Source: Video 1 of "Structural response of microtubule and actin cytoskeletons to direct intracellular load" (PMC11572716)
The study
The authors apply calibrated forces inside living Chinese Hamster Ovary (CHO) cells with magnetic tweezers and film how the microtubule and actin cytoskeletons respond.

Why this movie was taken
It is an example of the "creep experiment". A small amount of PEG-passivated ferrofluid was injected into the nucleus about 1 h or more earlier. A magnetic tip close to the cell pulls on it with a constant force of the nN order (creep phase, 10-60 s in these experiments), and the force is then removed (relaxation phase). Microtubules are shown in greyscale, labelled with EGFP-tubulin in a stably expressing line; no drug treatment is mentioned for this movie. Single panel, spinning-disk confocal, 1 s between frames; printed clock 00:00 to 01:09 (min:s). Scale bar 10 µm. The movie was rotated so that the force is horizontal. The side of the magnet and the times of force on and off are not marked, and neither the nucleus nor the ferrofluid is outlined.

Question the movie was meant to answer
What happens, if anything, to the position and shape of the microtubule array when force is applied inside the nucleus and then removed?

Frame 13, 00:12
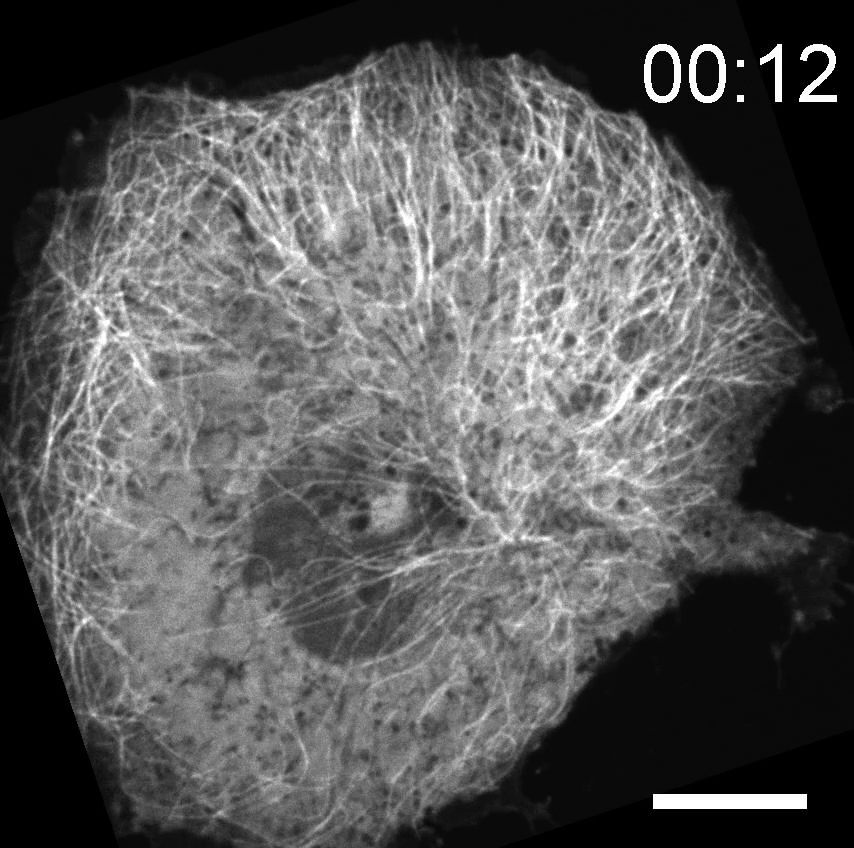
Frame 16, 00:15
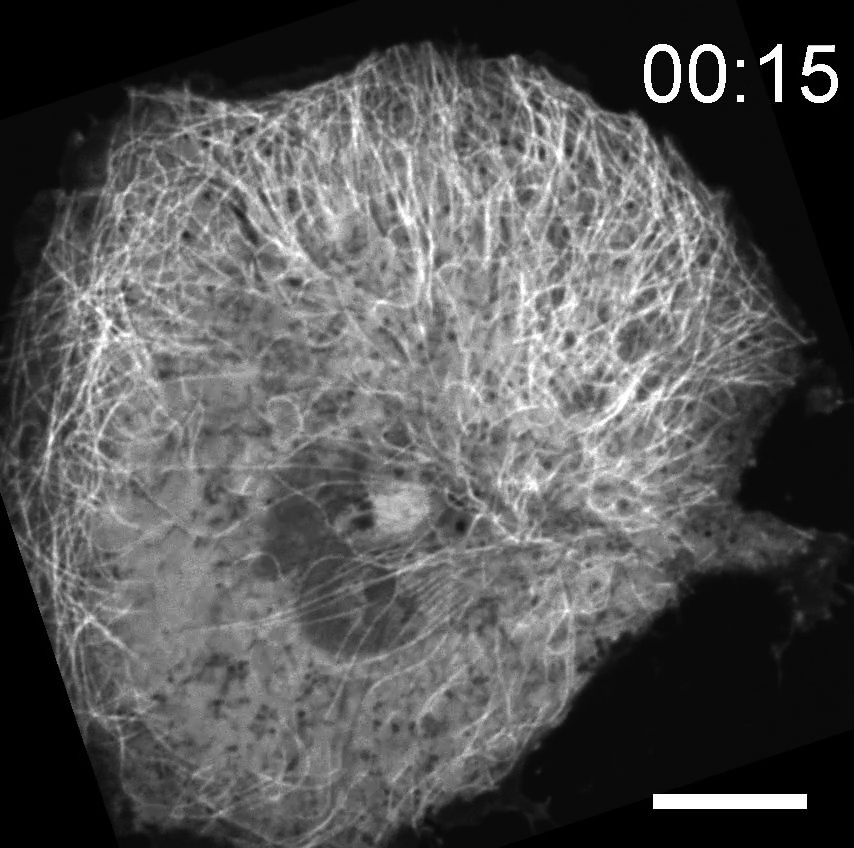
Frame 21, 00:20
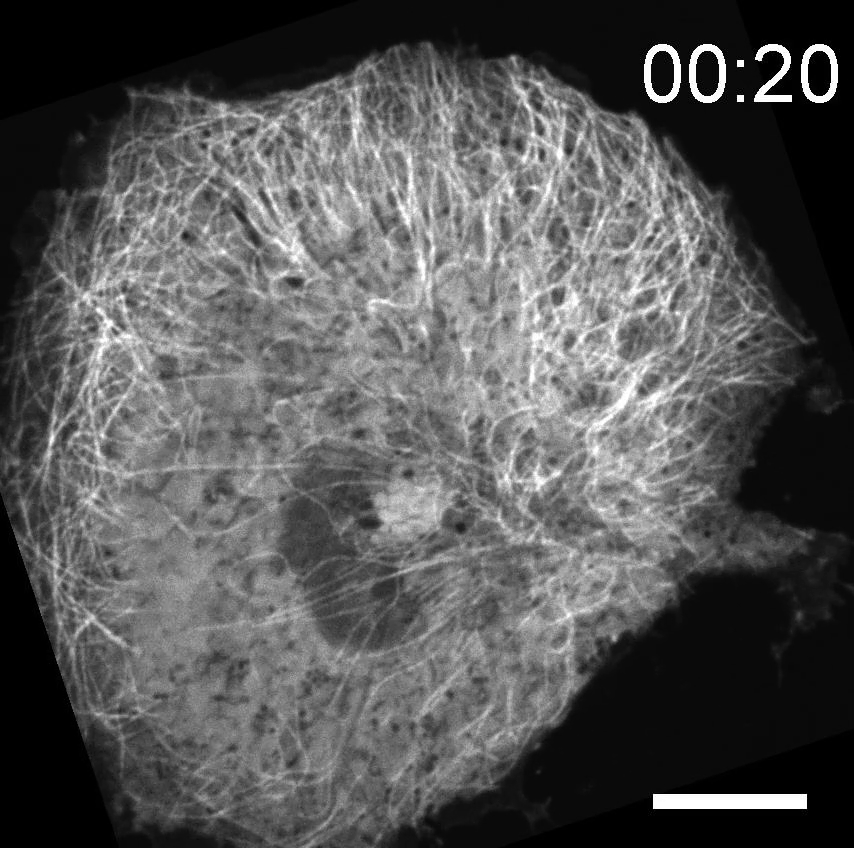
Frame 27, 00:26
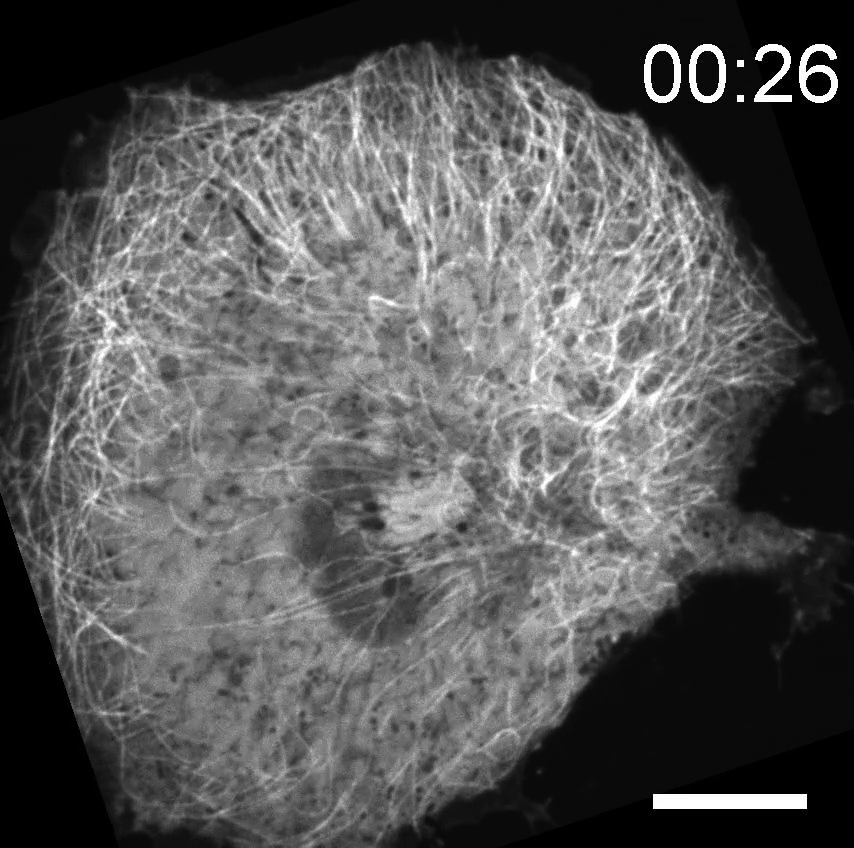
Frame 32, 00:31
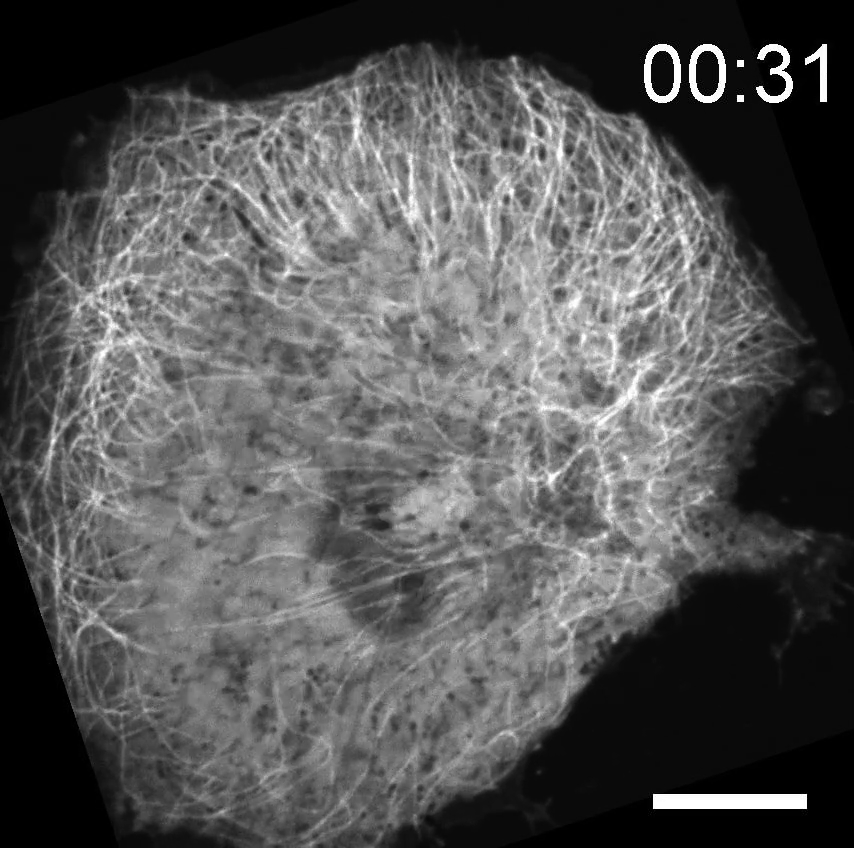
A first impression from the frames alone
A sharp-edged, tubulin-rich, organelle-poor compartment opens within 1-2 s of load and empties slowly after release. Frames: from 00:11-00:12 a patch brighter than ordinary cytoplasm appears inside the nuclear outline. It grows along the pull, shows fine streaks parallel to it, stays compact, and fades over about 35 s after the recoil. It contains few of the dark vesicle-like spots found in the cytoplasm; the darkest ones sit at its trailing edge. Inference: a fold or gap beside the nucleus may open faster than organelles can follow, so the cell draws in cytosol and free tubulin while organelles are sieved out. That would be poroelastic filtration caused by nuclear displacement. The streaks could be envelope wrinkles or aligned filaments. Tubulin does not visibly flood the rest of the nucleus, which argues against open rupture. Nuclear tilt or a thicker cytoplasmic layer in the slice remains a strong alternative.

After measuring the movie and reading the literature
Bright cell fluid fills space behind pulled droplet
When a magnetic droplet placed in the nucleus is pulled through a living cell, a bright patch that looks like cell fluid with few organelles appears within seconds where the droplet had been, in all three tubulin-labelled recordings available, and it fades slowly in the two that show the release.

What cannot be tested comes first: no movie has depth information, an envelope marker, an inert dye or different pull speeds. Filtration and the exact location of the patch therefore remain inference.

The patch itself is real. Before the pull, the nucleus contains a dark spot that the authors outline, with a pale area, as ferrofluid. When force comes on, the spot moves away and a bright, compact patch opens in its place. Signal at a fixed point goes from 0.3 to 1.1 times cytoplasm in two frames and to 1.5 within some five seconds; after release it stays bright for about nine seconds and then fades slowly. It is brighter than all 107 cytoplasm tiles sampled. Its low number of dark organelles is suggestive only, because about a tenth of the tiles have as few.

It repeats in 3 of 3 tubulin recordings. In the latrunculin cell the droplet moves about 5 microns in 5 seconds while the cytoplasm behind moves about half a micron. The space left is brighter and has fewer dark spots than every tile sampled in that cell. In the single-microtubule movie, a dark corner turns bright about four seconds after load, and fades after release; that crop is too small to count organelles or identify the nucleus.

My best reading is that cytosol carrying free tubulin refills a gap or wake on the droplet side of the nucleus faster than organelles follow. Several results limit this. Organelle exclusion is clear in only 1 of 3 recordings. In the main cell, the trailing edge of the whole nucleus moved nearly 4 microns while the cytoplasm behind hardly moved, and that zone filled with ordinary-looking cytoplasm, so bright fill is not a general feature of nuclear movement. The apparent nucleus also shrinks by more than half in the slice and recovers as the patch fades; tilt or lift is therefore part of the event, though tilt alone does not readily explain fluid brighter than anywhere sampled. Rupture is unlikely, since the rest of the main nucleus stays dark, but is not excluded. Because the effect survives latrunculin, an intact actin mesh is not needed as a sieve.

The authors show the patch in Figure 1b, inside an outline of nearly fixed size, and do not discuss it; all figures were viewed. Fluid-solid separation in cytoplasm is known from surface loading. What is left as new is a visible pocket beside a nucleus loaded from inside, in three recordings with one label.

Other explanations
1) Nuclear tilt or lift brings a pre-existing layer into the slice. For: apparent nuclear area more than halves and returns; droplet darkness is lost and returns; main trailing nuclear edge leaves only ordinary cytoplasm. Against as sole cause: brighter than all sampled tiles in V1 and V4, and cleaner than all tiles in V4. 0.22 alone; likely contributes. 2) Envelope rupture or injection scar admitting tubulin. For: injected nucleus, patch within the outline, no envelope marker. Against: lower nuclear lobe stays 71-81 grey levels in V1. In V4 a fixed nuclear window did rise from 108 to 150 at the end, which goes the other way but is probably the nucleus leaving the window. 0.08. 3) Optical effect of ferrofluid. Against: dark droplet lies ahead of the patch in V4, and patch outlasts load in V1 and V5. For: it always appears at the droplet. 0.04. 4) New polymer or bundling: fast rise, smooth texture in V4; V1 streaks unexplained. 0.01.

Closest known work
PMC13008352 (opened at passages): cytoplasm as a poroelastic medium, with relative flow of fluid and solid over seconds and microns after cell-surface loading, and organelles helping to set pore size. Same: fluid and solid phases separate on a seconds scale. Left as new: a visible tubulin-rich pocket, organelle-poor in V4, behind a droplet-loaded nucleus. PMC11436441 (abstract only): model of poroviscoelastic cytoplasm, no such pocket in the abstract. PMC7759381 (abstract only): organelles, actin and soluble fluorescein co-move with asters in frog extract, the opposite outcome. Ten searches of open titles and abstracts found no pocket of this kind; that is a limited search.

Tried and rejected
Dark-pixel fraction did not separate patch from cytoplasm in V1. Dense-tile spot counts left V1 not significant. Wake of the whole nucleus in V1 was tested and is of ordinary brightness. Exponential fit of the fade was degenerate, so no time constant. V4 thresholded areas and right edges after frame 6 merge with microtubules and were dropped. V2 rejected as a replicate.

